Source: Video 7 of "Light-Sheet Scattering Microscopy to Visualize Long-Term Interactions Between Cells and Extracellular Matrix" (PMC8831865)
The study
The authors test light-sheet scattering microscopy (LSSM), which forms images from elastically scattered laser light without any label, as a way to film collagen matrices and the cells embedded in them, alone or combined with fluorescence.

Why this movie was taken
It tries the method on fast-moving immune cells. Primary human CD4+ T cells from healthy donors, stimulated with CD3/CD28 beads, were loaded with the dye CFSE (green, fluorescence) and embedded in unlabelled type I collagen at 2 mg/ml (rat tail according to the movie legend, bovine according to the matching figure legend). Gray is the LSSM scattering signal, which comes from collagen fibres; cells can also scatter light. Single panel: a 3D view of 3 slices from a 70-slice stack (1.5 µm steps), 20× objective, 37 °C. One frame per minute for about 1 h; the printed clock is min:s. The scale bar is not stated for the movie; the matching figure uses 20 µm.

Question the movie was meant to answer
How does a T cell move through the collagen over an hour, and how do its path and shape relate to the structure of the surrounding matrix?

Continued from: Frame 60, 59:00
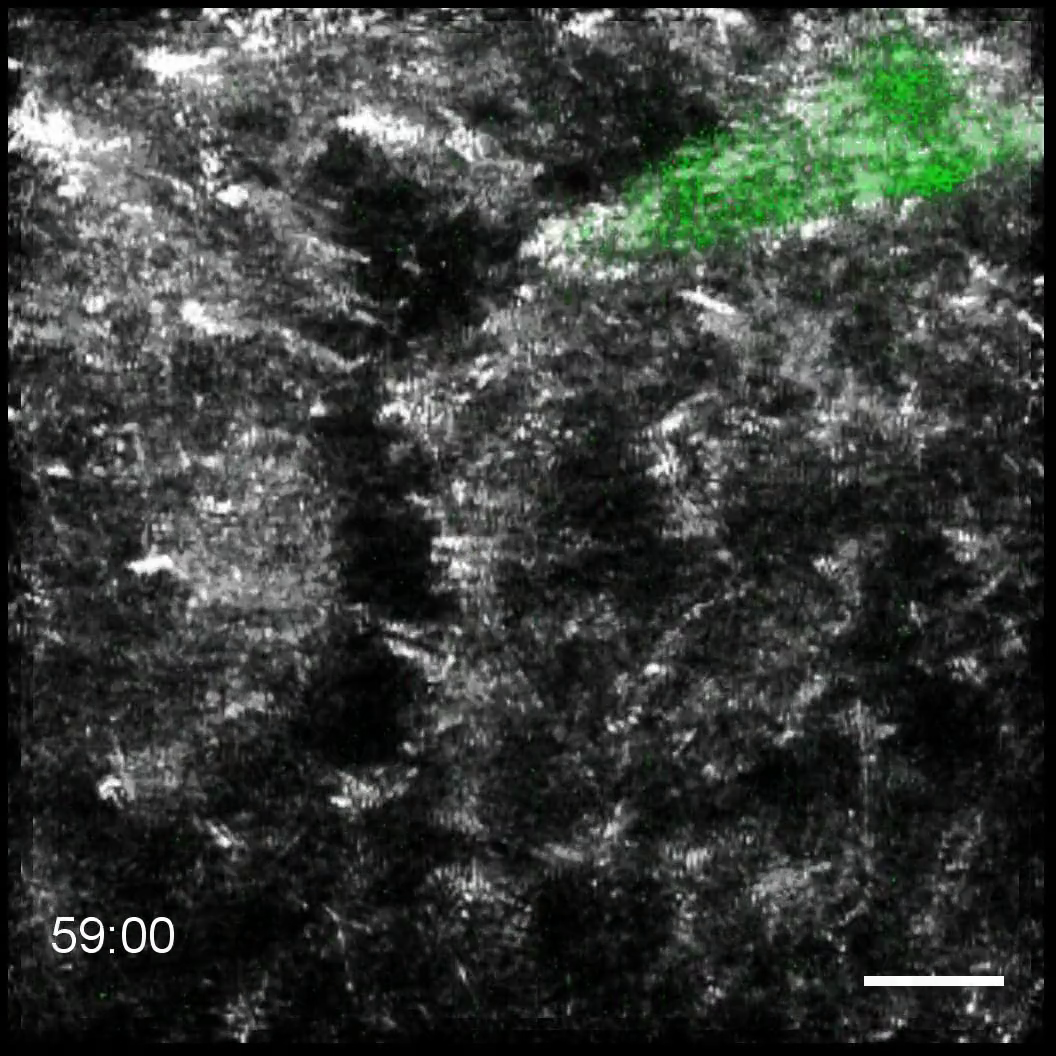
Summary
An activated CD4+ T cell moves through collagen by changing shape. Usually a protrusion extends and the rear follows later, probably through actin-driven extension and myosin II contraction, neither of which is labelled. From 00:00 to 21:00 the cell stays beside a fibre-poor space, probing and withdrawing while the gel drifts. It retreats from the space by 23:00, pauses, then swings back between 28:00 and 30:00. By 33:00 a narrow process emerges from its flank into ground it has not occupied during the movie. The body follows by 36:00, and the cell advances in steps, at times pinched into an hourglass, until about 41:00. CFSE in these slices falls to between about an eighth and a third of its 34:00 level during this excursion, so much of the cell is probably above or below them. It then stalls until about 48:00, when its rear starts to push back. It stretches into a long column by 51:00, gathers itself at 53:00 and reaches its earlier hollow by 54:00. By 56:00 it turns into the fibre-poor space, and by 58:00 it has passed beyond it. At 59:00 the rear catches up, with a dark trail behind. The cell thus alternates stalls, reversals and surges rather than crawling steadily.

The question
The movie answers this partly. It shows the path in these slices: shuttling beside the space (00:00 to 32:00), a sideways excursion of about 35 µm (33:00 to 48:00) and a return along the cell's own track and beyond (48:00 to 59:00), with bursts near 10 µm per minute. Shape changes with it: rounded during some stalls, elongated or waisted during surges. Matrix structure relates loosely to direction. The cell bypasses the open space (21:00, 34:00) yet later crosses it (56:00 to 58:00), so openings probably ease passage without dictating it. More clearly, the cell changes the matrix: its vacated track becomes a lasting dark channel that it reuses. One cell, three slices, movement in depth and an unlabelled nucleus prevent firm causal claims. Distances assume a 10 µm bar, which fits T-cell size; 20 µm would double them and make the cell implausibly large.

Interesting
1. The cell appears to make a channel and reuse it (36:00, 54:00 to 59:00). Along the sideways route, scattering ends at less than half its level before the cell entered, while the flanks do not dim and the cell is no longer level with it. I am confident of the darkening and retracing, and fairly confident that it is displaced or broken collagen and not a shadow. Other leukocytes can push fibres outward with a central actin pool, but only transiently [PMC12307229]. Full-stack imaging, beads in the gel, and protease or actin inhibitors would separate pushing from digestion.

2. Several protrusions seem to compete before one wins (21:00, 29:00, 34:00, 54:00). Polarity may stay unstable until contraction empties the losing side. I am moderately confident of the competition; the mechanism is a guess. Live actin and myosin II reporters, with Arp2/3 or ROCK inhibition, would separate protrusion from contraction.

3. Strongly scattering, CFSE-poor material caps the cell's rear at 59:00. It could be organelle-rich cytoplasm, a uropod or dragged collagen. That it moves with the cell favours cell material, with moderate confidence. Elsewhere, bright scattering can mask CFSE in the merged picture: the 18:00 strip carries dye at its base. Membrane, nuclear and uropod labels plus fluorescent collagen would distinguish these.

